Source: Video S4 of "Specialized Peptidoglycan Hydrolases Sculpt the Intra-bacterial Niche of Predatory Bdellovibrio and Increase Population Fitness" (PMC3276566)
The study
Bdellovibrio bacteriovorus is a small bacterium that preys on other Gram-negative bacteria and grows inside them. The authors delete two of its dacB-like genes, bd0816 and bd3459, predicted to encode enzymes that act on peptidoglycan (cell wall), and compare mutants with wild type HD100 on two prey species, E. coli and Acinetobacter baumannii, whose peptidoglycan differs in cross-linking.

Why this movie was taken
It is the example of the double deletion mutant (Δbd0816 Δbd3459) with A. baumannii prey. Time-lapse phase contrast, 100× objective, no fluorescent marker; single panel. Predator and prey were mixed, left 10 min at room temperature, then placed on a 1% agarose-Ca/HEPES pad. The methods give one frame per minute; the file has 40 frames, played at 7 per second. No clock is printed. Scale bar 2 µm. The caption points to a prey cell on the right-hand side with a Bdellovibrio attached.

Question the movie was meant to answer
What do the attached mutant Bdellovibrio and its prey cell do over time, in position and in shape, and when?

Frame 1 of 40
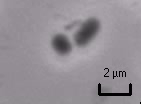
The predator is at the attachment stage and still outside its prey. The slender Bdellovibrio, about 1 µm of it visible, lies against the long flank of the right-hand Acinetobacter, apparently touching it by one pole. It looks much fainter than the prey because so thin a cell retards little light in phase contrast. The prey is still an elongated rod of about 2 × 1 µm, dense and smooth in outline, with no sign of lysis or rounding.

In wild-type predation, Bdellovibrio attaches by a pole, opens a small pore through the outer membrane and peptidoglycan, squeezes into the periplasm and reseals the hole. The prey usually rounds into a bdelloplast, in which the predator then grows. DacB-type enzymes typically cut the peptide cross-links that stiffen the wall, so Bd0816 and Bd3459 are candidates for loosening it during entry. With both missing, the movie tests whether the predator still gets in, how long that takes, and whether the prey still rounds.

The neighbouring Acinetobacter is a shorter oval. It could be a naturally coccobacillary cell or one already invaded during the pre-mix; this frame cannot say, so it is an imperfect uninvaded control.

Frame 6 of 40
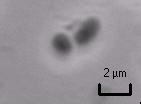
The mutant Bdellovibrio keeps its hold on the right-hand prey for the nominal 5 minutes without clear entry. Its outer end has hardly moved, and the body is only fainter, especially nearest the prey; the blurring prey edges suggest focus drift, so this is not evidence of entry. Holding one position while other predators move suggests firm attachment. In wild-type predation this is when the pole commits and the pore is prepared, but any such work here is invisible. The prey remains a dense rod, with no rounding.

A second Bdellovibrio contacts, or nearly contacts, the oval neighbour end-on in frame 2. A predator lies there at a different angle in frame 3, probably the same cell pivoting about its pole, and has gone by frame 4. That fits the reversible first contact known for Bdellovibrio; entry within a minute is unlikely, since the oval did not change. Another predator crosses nearby in frame 3, so free hunters remain active.

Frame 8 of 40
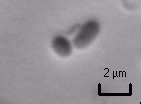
The mutant Bdellovibrio is still outside its prey and attached, about 7 minutes into the nominal timeline. Now that focus has returned, its body can be traced again as a slender rod of roughly 1 µm, running from the upper flank of the right-hand Acinetobacter to a free outer end. That is about the length visible at the start, so no measurable part of it has gone in, and the fading near the prey at frame 6 was indeed defocus. The outer end now lies roughly 0.2 µm nearer the oval neighbour than before, with the contact unchanged. This may be a first pivot about the attached pole, but it came together with the change of focus.

The prey remains an elongated rod of about 2 × 1 µm with a smooth outline, so its wall still holds the rod shape. Wild-type predators also spend minutes attached before entering, so this wait alone does not show a defect. The pole may be working on the envelope, but a pore would be too small to see here.

The oval neighbour is unchanged. A blurred, predator-sized rod, probably another free Bdellovibrio, appears away from the pair in frame 7 only.

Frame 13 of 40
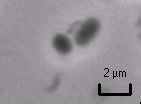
The mutant Bdellovibrio stays attached outside its prey through the nominal 12 minutes, with no measurable entry. About 1 µm of its body still lies beside the right-hand Acinetobacter, with one end at the prey's upper flank and the other near the oval neighbour. That outer end is about 0.3 µm nearer the oval cell than at the start, although focus has softened back to about its opening state. The body has therefore pivoted about its contact since frame 7. From about frame 11 it also looks more bowed. Bdellovibrio is naturally comma-shaped, so a slight roll or tilt about the attached pole could bring its curve into view. Pushing against the envelope is also possible, but the bend alone cannot show it.

The prey remains a rod of about 2 µm. Its edges are softer, but its width has not changed measurably, so this is not rounding. The wall still holds the rod shape, and any cutting at the contact is too local to see.

A free, curved Bdellovibrio appears below the oval cell in frame 13 without touching it. The oval cell has kept its shape.

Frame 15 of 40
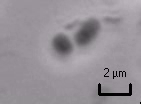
The mutant Bdellovibrio is still outside but pivots on its hold. Between frames 13 and 14 its outer end swings 0.3 to 0.4 µm away from the oval neighbour, back almost to where it began the movie, while the other end stays at the same spot on the prey's upper flank. It keeps this angle in frame 15. Swinging out and back around one fixed end is the best evidence so far for attachment by one pole. The bowed body also looks straighter, which favours a change of pose over sustained pushing. The swing could come from the flagellum, which Bdellovibrio carries at the pole opposite the attachment pole, or from passive drift.

About 1 µm of the predator still shows, so I see no entry after a nominal 14 minutes. Its fainter inner part fits softening focus. The prey remains a rod, and its paler upper end is probably focus too.

The free predator below the oval cell has gone by frame 14. In frame 15 one lies near the prey's upper pole, perhaps the same cell, with no clear contact.

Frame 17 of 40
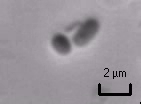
The mutant Bdellovibrio is still attached and still outside its prey at a nominal 16 minutes. With sharper focus its body is again a continuous slender rod of about 1 µm, reaching from the free outer end to the prey's upper flank. The faint inner part in frames 15 and 16 was therefore defocus, not a pole already inside. The body keeps close to the angle it took at frame 14. Its outer end lies at most 0.2 µm nearer the oval cell, which the sharper focus could partly explain, so the contact still holds while the pose varies a little.

The Acinetobacter remains a rod of about 2 µm, so whatever the predator's pole may be doing to the envelope has not cost the wall its rod shape. The paler end has switched from the upper to the lower pole, and the oval neighbour shows the same gradient, which points to focus rather than leakage of contents.

The free predator near the prey's upper pole has gone by frame 16, so it did not settle there. The attached cell is still the only one seen holding on to this prey.

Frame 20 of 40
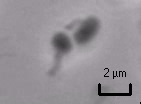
The mutant Bdellovibrio is still attached and still outside, now at a nominal 19 minutes. About 1.1 µm of it can be followed from the free outer end to the same place on the right-hand prey's upper flank, and its small shift since frame 17 is shared by both Acinetobacter, so it is drift. The prey looks a little broader and softer, but so does the neighbour's outline. With focus slipping, I would not call this rounding, and the rod shape still holds.

The new event is at the oval neighbour. By frame 20 another Bdellovibrio, with about 1.4 µm visible, touches or overlaps its lower end; nothing was there in frame 19. So much of its body outside fits a fresh, pole-first collision. It may be the free predator seen away from the pair in frame 18, but one-minute gaps cannot link them. An earlier visitor left this cell quickly, so whether this contact lasts will separate probing from attachment.

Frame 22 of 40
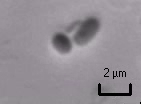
The second Bdellovibrio has let go of the oval neighbour, so that contact was probing rather than attachment. By frame 21 it is no longer there, and a free predator about 1.3 µm long lies roughly 3 µm away, probably the same cell; it too has gone by frame 22. Entry within a minute is unlikely, because the oval cell has not changed shape. Both visitors seen touching this cell left within about a minute or two, whereas the first predator has held its prey throughout, as expected if loose first contact only sometimes becomes firm attachment.

That attached mutant is still outside at a nominal 21 minutes. As focus sharpens, about 1.1 µm of its body again reaches the same upper-flank site. Its outer end lies perhaps 0.2 µm nearer the oval cell, too little to separate a pivot from focus change. The prey's outline is crisp and elongated again, so the softening at frame 20 was defocus, and the wall still keeps its rod shape.

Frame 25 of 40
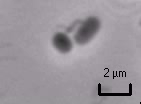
The mutant Bdellovibrio is still attached and still outside its prey at a nominal 24 minutes, but its pose shows the polar attachment more clearly. From frame 24 its inner end curves over to meet the upper flank of the right-hand Acinetobacter, while the denser outer end stays near the oval cell. About 1.1 µm of the predator remains visible, so it has not measurably shortened as it would if it were moving in. The inner part looks thinner, but that could be a change of focus or a slight roll of the curved cell; squeezing through a pore is not shown.

A very faint streak runs outward from the free end in frames 23 to 25. It lies where a sheathed flagellum would be, but a diffraction fringe is equally possible. Electron tomography elsewhere suggests that most stably attached Bdellovibrio have drawn the flagellum in (PMC10225642), which weakens the flagellum reading.

The prey keeps its rod shape of about 2 µm and its density, so the wall shows no sign of general loosening or lysis. The oval neighbour is also unchanged, with no new predator on it.

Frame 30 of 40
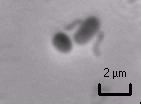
The mutant Bdellovibrio is still attached and still outside its prey at a nominal 29 minutes, but it pivots again. From frame 29 its outer end swings slightly, by about 0.1 µm, away from the oval neighbour, while the inner end stays on the prey's upper flank. About 1.1 µm remains visible, so the contact still acts as a hinge and no measurable length has gone in. Flagellar pushing or passive movement could turn it. The faint streak beyond the free end is lost as the body swings, and its identity stays open.

A second Bdellovibrio, about 1.5 µm long and gently curved, has reached the opposite flank of the same prey in frame 30, with one end touching or nearly touching it. It was absent in frame 29, so this is a fresh encounter, not yet attachment. Free predators pass in frames 26, 28 and 29, perhaps the same cell.

The prey remains a dense rod of about 2 µm, so prolonged attachment has brought neither rounding nor lysis.

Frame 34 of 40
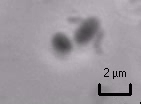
The right-hand Acinetobacter now has two Bdellovibrio against it, because the newcomer on its opposite flank has stayed for about four minutes, longer than either visitor to the oval neighbour. It holds nearly the same place and curve in frames 30 to 33, and its paler outer part in frame 33 is loss of focus. By frame 34 it lies a little closer along the flank. Staying this long goes beyond a chance collision, but with about 1.4 µm still outside it could be either firm attachment or a longer reversible contact.

The first mutant holds its pose through frame 33, then swings abruptly by frame 34. Its outer end moves roughly 0.6 µm away from the oval cell while its inner end stays near the same upper-flank site, the largest pivot yet. Flagellar motion or passive displacement could drive it. Only about 0.9 µm is distinct, but the whole field is defocused, so this apparent shortening is not yet evidence of entry.

The prey looks more tapered in frame 34, yet its neighbour blurs too. Its rod shape was clear through frame 33, a nominal 32 minutes, so I see no established rounding. A blurred body, probably a free predator, passes below the pair in frame 33 only.

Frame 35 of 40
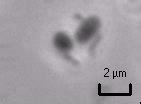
The first mutant Bdellovibrio now gives its first credible sign of entry, at a nominal 34 minutes. Only about 0.5 µm shows outside the right-hand Acinetobacter, against about 0.9 µm a minute earlier, and the remaining stub still meets the same upper flank. Focus is no worse than in frame 34, so defocus explains this drop less well than it did there. The stub has also swung further away from the oval neighbour, however, and a cell tipping out of the focal plane would look shorter too. Continued shortening would support entry; a return to 1 µm would rule it out.

The prey remains a rod of about 2 µm, so any pore has not loosened the wall as a whole. The predator on its opposite flank pivots, its outer end swinging roughly 0.5 µm, with no measurable loss of length.

Another Bdellovibrio, about 1.2 µm visible, newly touches or overlaps the oval cell's lower end, where an earlier visitor soon left.

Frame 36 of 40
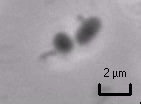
The first mutant Bdellovibrio is now probably moving into the right-hand Acinetobacter, at a nominal 35 minutes. Only about 0.4 µm of it projects from the upper flank, slightly less than at frame 35, and the stub is fainter as well. It stays short although focus is no worse and its angle has changed again, which makes tipping out of the focal plane less likely. The attached pole presumably passes through a narrow pore into the periplasm, so the double mutant seems able to breach this wall. The prey remains a rod of about 2 µm, so this local breach has not brought rounding.

The predator on the opposite flank has gone. With over 1 µm outside a minute earlier, it more likely detached than entered, so its stay was longer than the other visits but still reversible.

At the oval neighbour, a Bdellovibrio with about 1.1 µm visible now meets the other side of the lower end. The contact has shifted roughly 0.5 µm, so this is either the same cell repositioning or a different one.

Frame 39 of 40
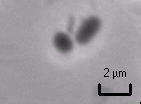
The first mutant Bdellovibrio is probably completing its entry into the right-hand Acinetobacter. Its stub at the upper flank shrinks to about 0.3 µm in frame 37 and is only a faint trace in frames 38 and 39, a nominal 38 minutes in. Progressive loss at one site since frame 34 fits a few minutes of movement through a pore after more than half an hour of attachment. The double mutant therefore seems able to enter without either DacB-like enzyme, although its body cannot be resolved inside the dense prey.

The prey is still a rod of about 2 µm, so entry has not brought the usual rounding. Loss of wall cross-link cutting could explain that, but this movie lacks a wild-type comparison.

The predator at the oval neighbour pivots in frame 37 and has left that end by frame 38. A rod of about 1 µm then lies between the two Acinetobacter, perhaps the same cell. Because the faint stub is still visible beside it in frame 38, it is less likely to be the first mutant released.

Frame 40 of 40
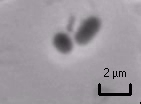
The first mutant Bdellovibrio has now probably gone into the right-hand Acinetobacter, at a nominal 39 minutes. At most a slight shading is left on the upper flank where its stub shrank, but so little contrast cannot show that entry is complete, and the predator is not resolved inside.

The prey is still a dense rod of about 2 µm, without lysis or a rounded bdelloplast, and its width has stayed near 1 µm throughout. In the companion movie of wild type on this prey, the Acinetobacter widens by about a third and turns paler before the predator disappears. Overall, the mutant held on outside for at least 33 minutes, plus unseen time before filming, then shortened over about five. If so, pore formation does not strictly need Bd0816 or Bd3459, while the retained rod shape fits a wall whose cross-links were not widely cut. Rounding might still come later. The wild-type predator there vanishes about 31 minutes into filming, so one cell of each cannot establish slowness.

The other predator, about 1 µm long, keeps its place between the two Acinetobacter, with one end close to the oval cell. Contact is not clear, and release of the first mutant remains a less likely source.

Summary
Bdellovibrio normally attaches to prey by one pole, opens a small pore in the envelope and squeezes into the periplasm, where prey usually rounds into a bdelloplast. DacB-type enzymes, which cut wall cross-links, could assist either step. Here a double mutant was already attached to the right-hand Acinetobacter at the start. About 1.0 to 1.1 µm of it stayed outside through frame 33 (a nominal 32 minutes), while it pivoted back and forth around one site on the prey's flank. It swung widely at frame 34. The visible body then fell to about 0.5 µm at frame 35, 0.3 µm at frame 37 and a faint trace at frames 38 and 39, with at most slight shading at frame 40. This is probably entry through a pore, although no predator is resolved inside. The prey remained a dense rod of about 2 × 1 µm throughout. Other predators touched both Acinetobacter, and most soon left.

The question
The movie answers this largely. For position, the mutant held one site until frame 33 or 34, then shortened there over about five minutes (frames 34 to 39), so it probably entered. Tilting out of focus or an unseen detachment between frames cannot be wholly excluded, especially as a similar rod lies between the prey cells from frame 38. For shape, the answer is clearer: frames 1, 22 and 40 show the prey as an elongated rod, with no rounding up to a nominal 39 minutes. In the companion wild-type movie the same prey species widens by about a third and pales before the predator disappears, and in the companion movie of this mutant on E. coli the prey also stays a rod after entry. The retained shape therefore fits loss of the two enzymes, as other work reports for E. coli prey of this double mutant (PMC10127604). Later rounding is unfilmed. Delay is not established, because both predators were attached before filming and only one cell of each is compared.

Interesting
1. The attached mutant kept pivoting. It turned toward the oval cell from frame 8, away at 14, toward it again around 22, slightly away from 29, and most widely at 34, just before it shortened. Most stably attached Bdellovibrio may draw their flagellum in (PMC10225642), so the body may be moved passively, or by a flagellum not yet withdrawn. The pivoting is fairly sure, although focus changed at some of these steps; its cause and link to entry are guesses. Fast imaging with a labelled flagellar sheath, in wild type and mutant, would test this.

2. Over half an hour of attachment preceded about five minutes of shortening. The wild-type predator on this prey also waits about 27 minutes of filming and then disappears within about four. Preparing the pore, rather than passing through it, may limit the rate in both, even though the two enzymes are reported to speed invasion (PMC4686830). I am moderately sure of the timing, but from one cell of each. Many timed entries, with fluorescent predator and labelled prey peptidoglycan, would test it.

3. Visitors to the oval neighbour left within minutes (frames 2 to 4, 20 to 21 and 35 to 38), and one left the attacked prey after five or six (frames 30 to 35). These may be ordinary reversible probing. Rounding by these enzymes is thought to signal that a prey is occupied (PMC4686830), but this prey never rounded, so that signal is unlikely to explain the departure. Comparing dwell times on cells known to be invaded or uninvaded, using fluorescent predators, would separate other kinds of exclusion from chance.

